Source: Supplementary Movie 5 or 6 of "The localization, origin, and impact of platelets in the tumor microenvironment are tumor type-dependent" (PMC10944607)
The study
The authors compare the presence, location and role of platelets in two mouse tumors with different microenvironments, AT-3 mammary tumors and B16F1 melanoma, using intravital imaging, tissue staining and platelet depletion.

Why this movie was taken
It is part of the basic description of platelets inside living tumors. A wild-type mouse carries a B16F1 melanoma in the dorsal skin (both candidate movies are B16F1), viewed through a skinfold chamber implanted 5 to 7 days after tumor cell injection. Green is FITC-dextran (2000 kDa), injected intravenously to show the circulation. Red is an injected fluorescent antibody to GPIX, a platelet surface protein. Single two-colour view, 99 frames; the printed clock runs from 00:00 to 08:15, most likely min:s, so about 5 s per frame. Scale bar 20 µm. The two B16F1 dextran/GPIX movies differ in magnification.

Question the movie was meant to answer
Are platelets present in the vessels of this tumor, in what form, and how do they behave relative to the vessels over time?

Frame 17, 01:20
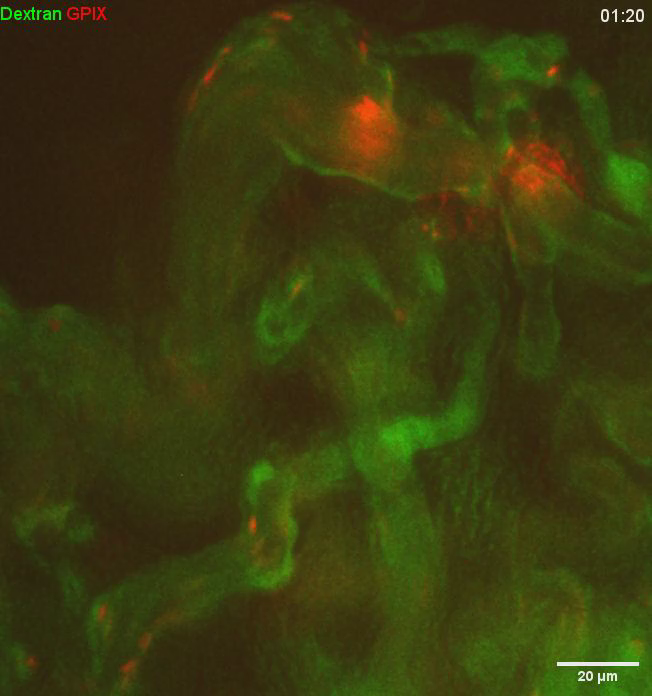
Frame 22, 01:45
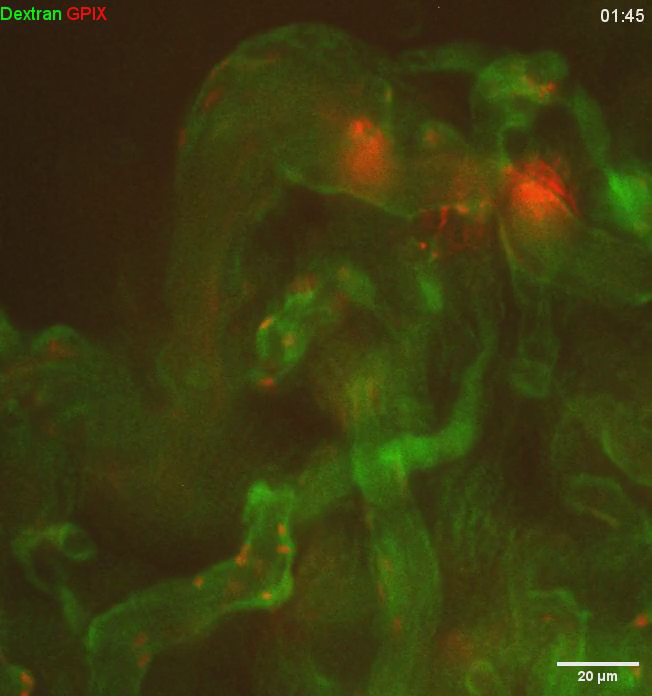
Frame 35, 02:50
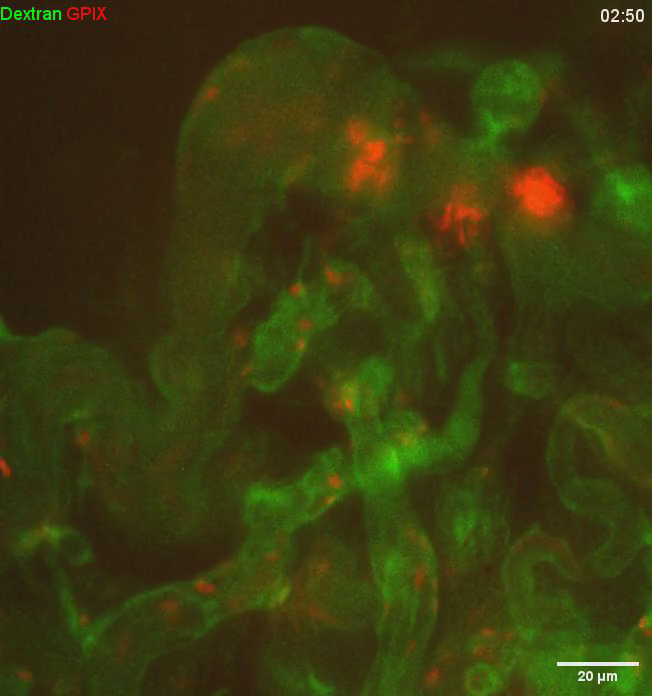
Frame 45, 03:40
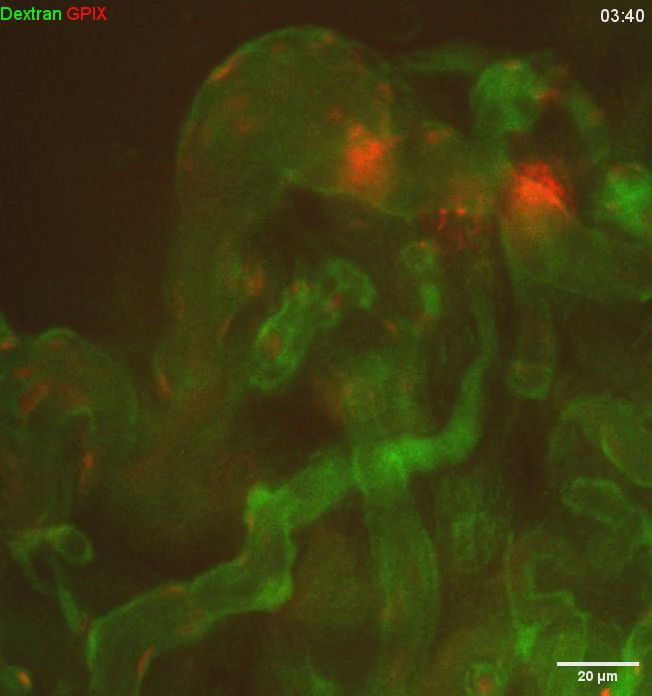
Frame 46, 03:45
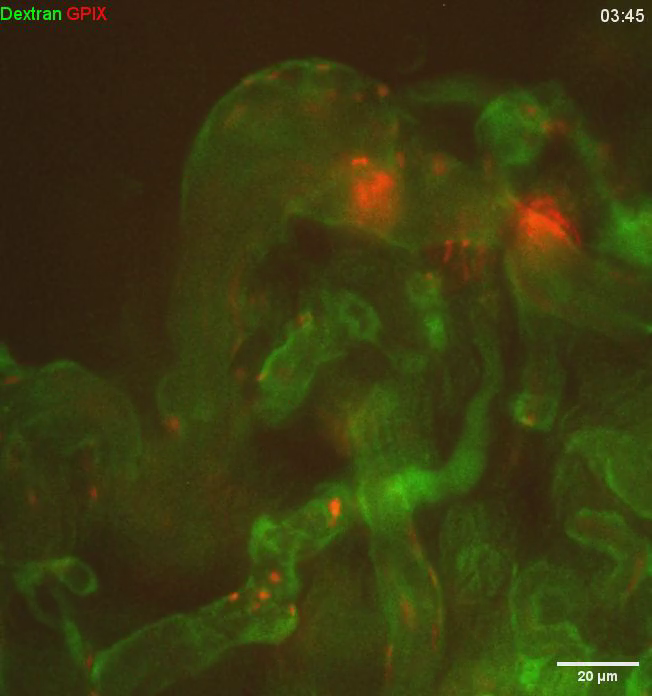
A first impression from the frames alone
The middle mass forms a regular comb of thin parallel rods standing off the vessel wall. In every plane that cuts this mass near the arch margin (e.g. 01:20-01:50, 02:05-03:00, 04:50-05:40) GPIX lies along the margin, with two to four thin rods running nearly perpendicular to it. By eye they are about 1-1.5 µm thick, up to 8-10 µm long and about 4 µm apart. They return with the same layout after focus changes and travel with the tissue. A packed platelet plug should look lumpy, like the left mass. Straight, spaced rods suggest GPIX guided by something else: platelets spread on matrix fibres or pericyte processes, platelet strings or membrane tethers on von Willebrand factor, platelets squeezed into slits of an unperfused side branch, or antibody held in phagocyte processes. Proplatelet-like extensions of a lodged megakaryocyte are a remote alternative, since that lineage also carries GPIX. The pattern is seen; every cause is a guess.

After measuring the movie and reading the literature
Platelet clump with finger-like projections in a melanoma
In one living mouse melanoma, one of three stationary platelet clumps beside a large vessel shows two to four stiff-looking fingers about 7 micrometres long that keep nearly the same layout for about four minutes; what holds them in that shape was not tested.

What cannot be tested comes first. The movie has no marker of vessel wall, matrix or von Willebrand factor, and was taken on a widefield macroscope. So neither the cause of the rods nor the claim that they lie on the tissue side can be settled.

The rods themselves are real. After drift is removed, the same two to four GPIX rods stand at the lower margin of the arch. At least two pass a fixed shape test in 49 of 60 frames between 17 and 76, with median length 6.9 µm and apparent width about 2 µm; common gaps are 3.2-4.4 µm. The same test finds nothing as persistent in 127 windows elsewhere in the field. The layout correlates at 0.84-0.90 across about four minutes and 0.65 later. Compression and motion do not explain it. But the rods tilt differently, and directionality is ordinary for this field, so 'regular comb' is too strong.

In another focal plane the site is a solid platelet lump, and it is redder than 95% of field windows. My first version also leaned on two supports that weakened on checking. The site's dextran signal is ordinary (31st percentile), so exclusion of the tracer is not shown. And the likeness in movie 10, the authors' occlusive-microthrombus movie, is partial: one of two clots shows two bars of similar pitch as profile peaks in 7 of 8 time blocks, but they segment as a comb-like bar in only one. The right mass in the main movie is streaked; the left is not noticeably so.

I still favour the ragged edge of a microthrombus, at about even odds. Folds of a collapsed branch, or perivascular platelets, remain open; the source reports perivascular platelets in this tumour. A megakaryocyte or phagocyte has no support here.

The source reports occlusive B16F1 microthrombi, but the passages read describe no such edge. Fig. 3 prints a ragged clot without comment; Fig. 5 shows a honeycombed aggregate; Fig. 4, from AT-3, shows granular clusters. Supplementary figure images could not be opened. The nearest opened paper, PMC8445961, describes columnar puncture thrombi with elements several times larger. What is left as new is a single live example of small static rods at a tumour platelet mass. Confocal stacks with CD31, collagen IV and a second platelet marker would decide its cause.

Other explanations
(1) Platelets lining folds of a constricted branch, or slits between endothelial or pericyte processes: fits stable strands; no wall marker; 20%. (2) Perivascular platelets spread on matrix or pericytes: the source reports perivascular platelets in B16F1 and the rods lie beyond the dextran margin in projection; widefield cannot place them; authors saw no transmigration; 15%. (3) Platelets on von Willebrand factor strings, or membrane tethers: tethers are about 50-200 nm wide in PMC13385270, too thin unless blurred or platelet-coated; 10%. (4) Megakaryocyte proplatelets, or antibody held in phagocytes: no evidence; no isotype-control injection found; 4%. (5) Compression or motion artefact as main cause: pitch not fixed, margin dot not smeared, 0 of 127 windows match; 1%.

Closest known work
PMC10944607 (source, opened): same tumour and antibody; reports occlusive microthrombi, not a fingered edge. PMC8445961 (opened): nearest structural idea; mouse jugular puncture thrombi built from platelet pedestals (~15 µm, spaced 20-30 µm) and columns (30-40 µm) around vaults. Same: columnar, not solid, platelet mass. Different: injured large vein, electron microscopy, elements several times larger. PMC13385270 (opened): integrin tethers ~50-200 nm wide on endothelium and neutrophils. PMC5818000 (opened): platelets with filopodia at endothelial gaps in embryonic veins, no large aggregates. PMC5356571 (abstract only): von Willebrand factor fibres in mouse tumour vessels. Left as new: one live record of static ~7 µm GPIX rods at a tumour platelet mass.

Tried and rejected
Compression grid: rejected, pitch differs between planes and pattern moves with tissue. Motion smear: rejected as main cause, although other spots lean slightly vertical. Chance vertical streaks: rejected, 0 of 127 windows match. Anisotropy as proof of order: fails, 46th percentile. Dextran exclusion as proof of a packed, occluded pocket: withdrawn, 31st percentile of field. Movie 10 as a full repeat: narrowed to a weak likeness. Rods following the wall of the right vessel: wall about 75° versus rods 97-111° in the margin planes. Striped dextran oval as shared cause: weak, inconclusive. Eight literature searches found no description of this pattern (the eighth not needed: seven searches were run).

